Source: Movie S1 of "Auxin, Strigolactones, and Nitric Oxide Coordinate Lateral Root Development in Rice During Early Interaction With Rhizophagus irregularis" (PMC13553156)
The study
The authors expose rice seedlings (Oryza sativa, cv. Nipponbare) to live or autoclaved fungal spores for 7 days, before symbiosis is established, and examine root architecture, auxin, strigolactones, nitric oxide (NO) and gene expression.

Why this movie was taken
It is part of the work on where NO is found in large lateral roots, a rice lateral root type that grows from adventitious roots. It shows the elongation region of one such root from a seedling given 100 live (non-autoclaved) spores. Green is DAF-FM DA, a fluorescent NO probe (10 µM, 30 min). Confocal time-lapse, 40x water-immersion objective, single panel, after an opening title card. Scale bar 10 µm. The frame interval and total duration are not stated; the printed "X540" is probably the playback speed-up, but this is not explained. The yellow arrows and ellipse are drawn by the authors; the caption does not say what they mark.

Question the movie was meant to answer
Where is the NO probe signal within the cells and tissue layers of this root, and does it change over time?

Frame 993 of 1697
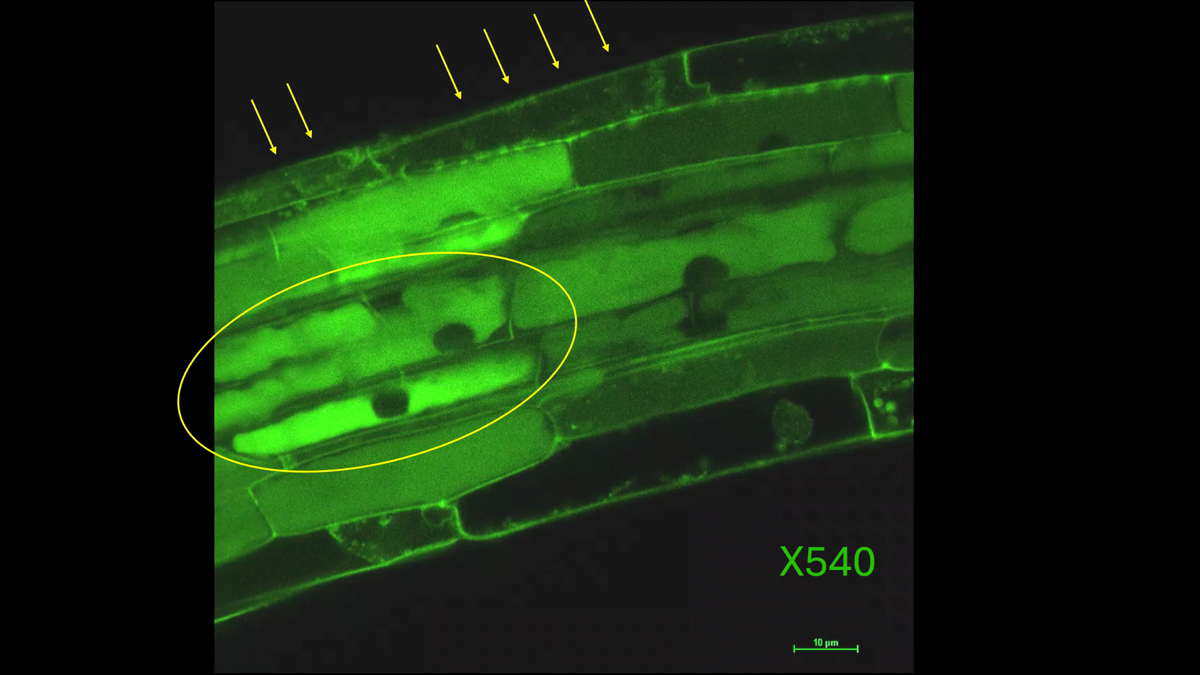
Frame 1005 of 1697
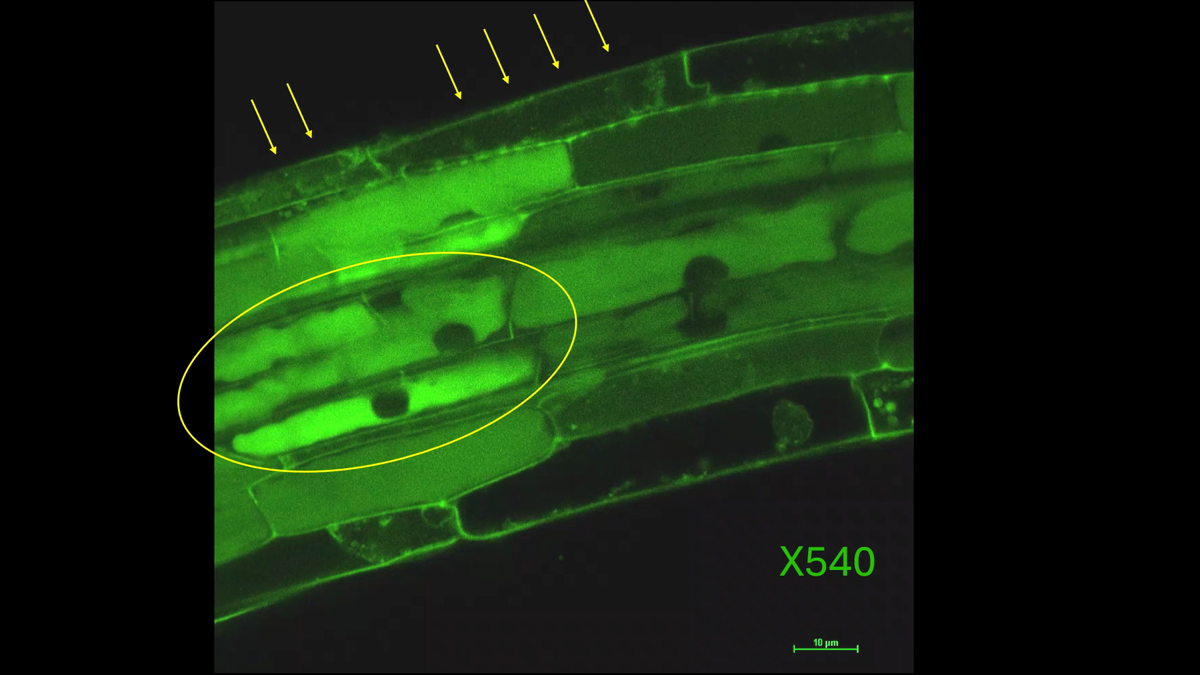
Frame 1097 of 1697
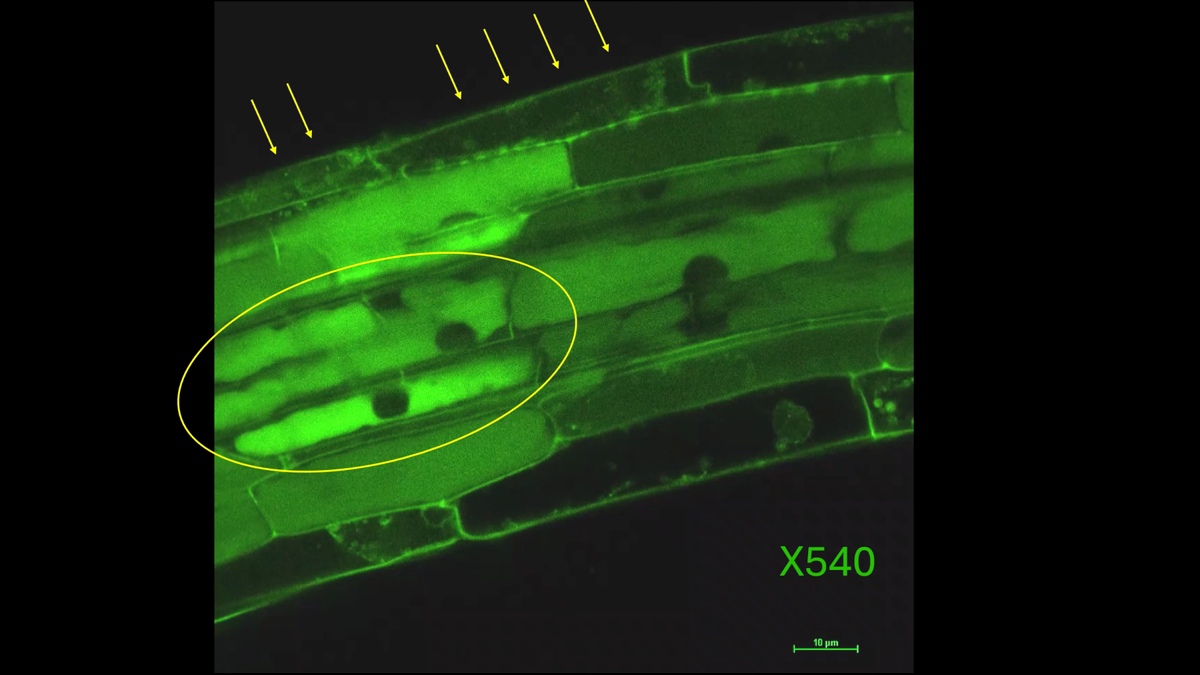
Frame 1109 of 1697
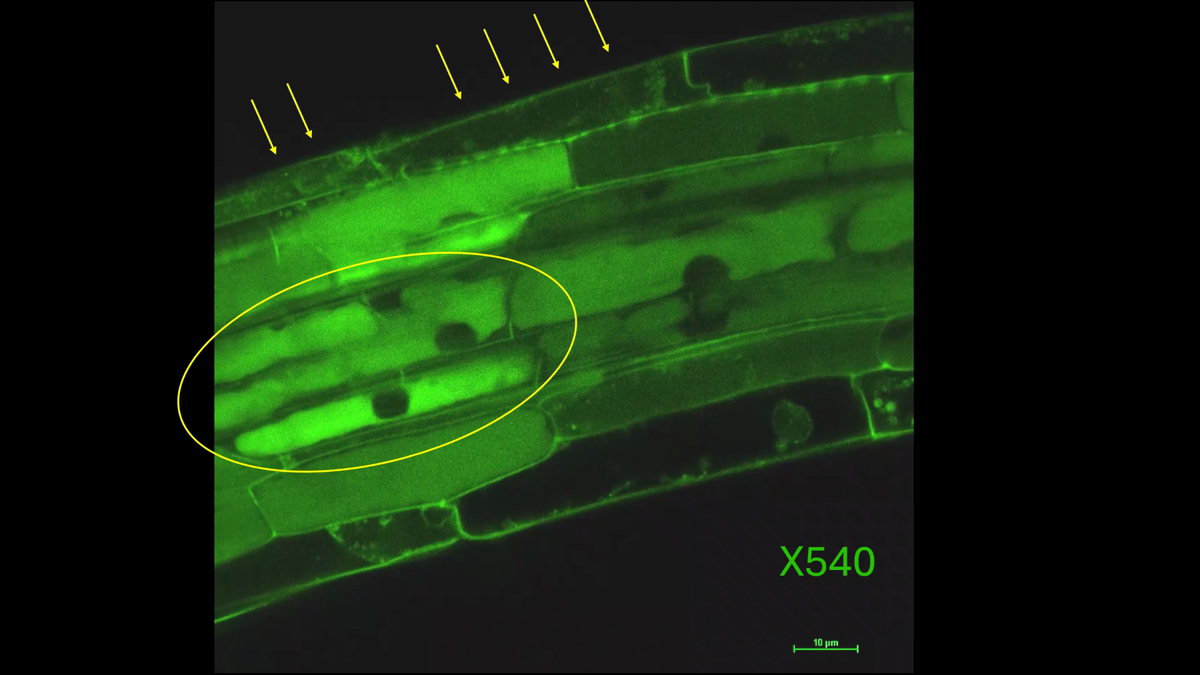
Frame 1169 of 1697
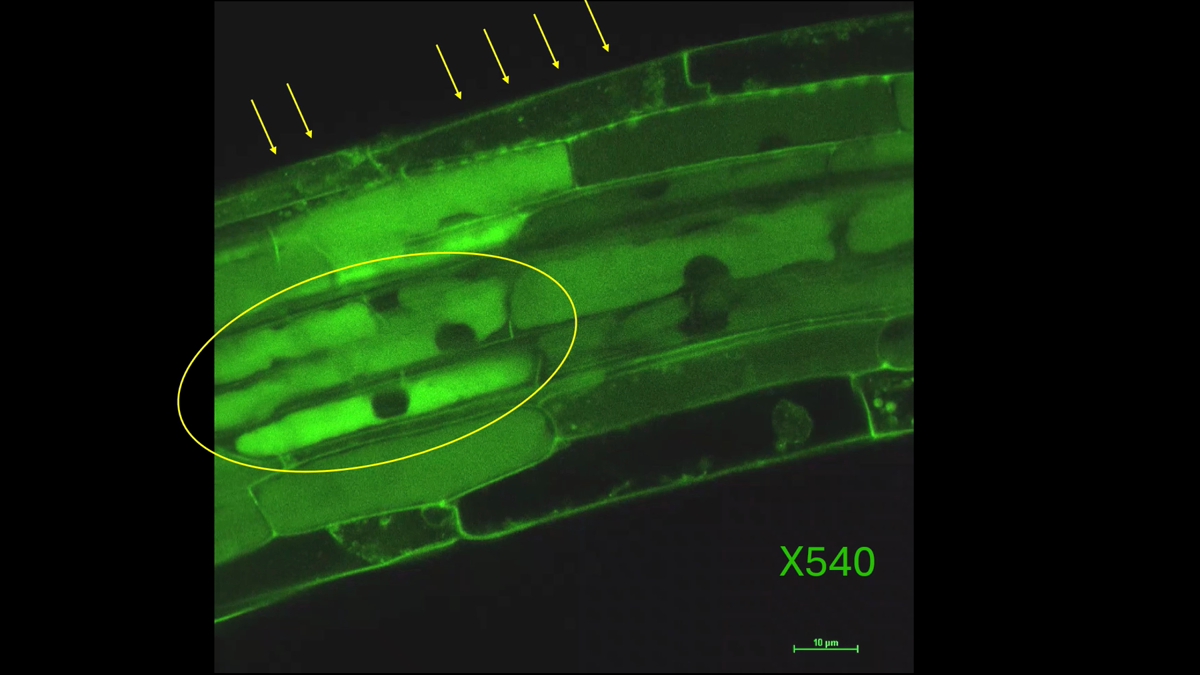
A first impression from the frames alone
One apparently uniform vacuole gradually resolves into a bright block by the end wall and a dimmer central domain. Seen: early images show nearly even probe signal across this vacuole. Faint dark patches appear around frame 993. By about 1249 a brighter rounded block stands out next to the end wall, and it persists to the end with an inner edge that blurs and sharpens. A new dark notch above it also persists. The notes treat each softening or sharpening as a separate episode, but across the whole movie the trend is directional. Established: freely diffusing dye should equalise quickly within one continuous vacuolar lumen. Inference: the vacuole may be partitioning into compartments with different dye content, or cytoplasm may be spreading over part of it. A neighbouring vacuole or cell rotating into a drifting focal plane is also possible.

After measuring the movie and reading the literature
Bright vacuole block is a shrinking optical section
In one root cell, the bright part of a vacuole that seemed to appear late is there from the first image while the dye signal around it fades, which is most simply explained, though not proven, by the vacuole and nucleus slowly changing shape or depth within one thin optical slice.

What cannot be tested comes first: no tonoplast marker, bleaching or timed z-stack exists for this cell, so whether its vacuole is one space stays inferred. Everything below concerns one cell in one time-lapse.

The first reader thought an evenly filled vacuole slowly sorts itself into a bright block beside the end wall and a dimmer centre. The contrast change is real, but the story runs the other way. The block already stands out in the earliest averaged images and barely changes (183 to 179 after normalising to a stable cortical vacuole). The lumen around it fades: the shoulder from 165 to 144, the upper lobe from 178 to 147. The bright area shrinks by about 42%, with no step at frame 993. Meanwhile the probable nucleus moves 1.3 µm towards the end wall and the dark pocket closes. The effect is modest. A blind segmentation into thirds gives only about a 1.08-fold change for this vacuole, 0 of 13 vacuoles reach 1.12-fold, and at least four others change as much.

Can depth alone do this? The paper's z-stack, Movie S2, says sometimes. A 0.84 µm step changes contrast within a lumen by at least 12%, with part of it nearly unchanged, in 22 of 96 vacuole sections one way and 15 of 96 the other; a 0.42 µm step does so in only 3 of 96 either way. One hand-picked nucleated cell looks strikingly like the disputed one, its block-to-lobe ratio going from 1.06 to 1.58 over six slices; a second hand-picked cell does not. Sections may repeat cells, and slices were taken in sequence.

Rigid drift alone fits poorly. The target tile falls to a correlation of 0.78 against a field median of 0.95, equivalent to about 2.1 and 0.8 µm of depth. The best reading, about 70%, is that nucleus, cytoplasm and tonoplast slowly rearrange, perhaps with a small focus shift, so a thin section cuts the vacuole differently. True separate compartments remain possible at about 5%.

In the passages read, the paper reports only vacuolar signal and moving epidermal particles. Figure 4 and Figure S5 images could not be opened. The nearest known result is that single confocal images of tobacco cells suggest several vacuoles where reconstruction finds one (PMC1190192); rice lateral-root vacuoles have mobile folds that differ between planes (PMC7352260). What is left as new is only another example, seen with an NO probe. Brightness differences inside this vacuole should not be read as differences in NO.

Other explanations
1. Rigid focus or sample drift alone, about 15%. For: S2 shows depth is enough in a minority of sections; other S1 vacuoles change by similar amounts in thirds. Against: inner tiles change far more than outer ones; the target tile is the lowest of 91.
2. A neighbouring cell or vacuole overlapping in depth, about 8%. For: inner cells are thin and overlap in S2. Against: no wall appears between the domains and the end wall stays put. Not tested in depth.
3. True partition into compartments with different dye content, about 5%. For: not excluded without bleaching; a persistent difference is unexpected in one well-mixed lumen. Against: the difference exists from the first image, the block gains no signal, no boundary is resolved.
4. Bleaching, clipping or display scaling as the main cause, about 2%. Target boxes are not clipped and ratios change locally, but other vacuoles do rise (185 to 196) or fall (138 to 128), and clipping affects the neighbouring brightest cell.

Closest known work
Nearest: PMC1190192 (opened at passages). Single confocal images of tobacco cells suggest several vacuoles, but 3-D reconstruction shows one continuous vacuole with folds, strands and a nuclear pouch. Same: apparent compartments from one section. Different: tonoplast GFP, cultured cells, no DAF-FM.
PMC7352260 (opened): rice root and lateral-root vacuoles with mobile tonoplast invaginations that differ between z-planes; the authors speculate that each vacuole is one connected system. Same organ and species; different marker, mainly epidermis.
PMC11635288 (opened at passages): BCECF bleaching in Arabidopsis roots shows connected lumens recovering in seconds. Same kind of test needed here; no two-domain time-lapse.
PMC4411111 (not opened; abstract in search): strands and bulbs are dynamic.
Left as new: only that this can be seen with an NO probe in one inner lateral-root cell.

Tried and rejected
Onset at frame 993: no step; the trend runs from early in the movie. A first 'dim' box gave a false fall in block/dim from 1.7 to 1.45 because it included the closing pocket; boxes were moved. Lateral drift: too small. Rigid z-drift: calibrated against the z-stack, insufficient alone. Blind segmentation: found depth-driven changes in S2 but 0 of 13 vacuoles over 1.12-fold in S1, so it does not single out the target. Second hand-picked S2 cell: no block. X540 was not converted into time.

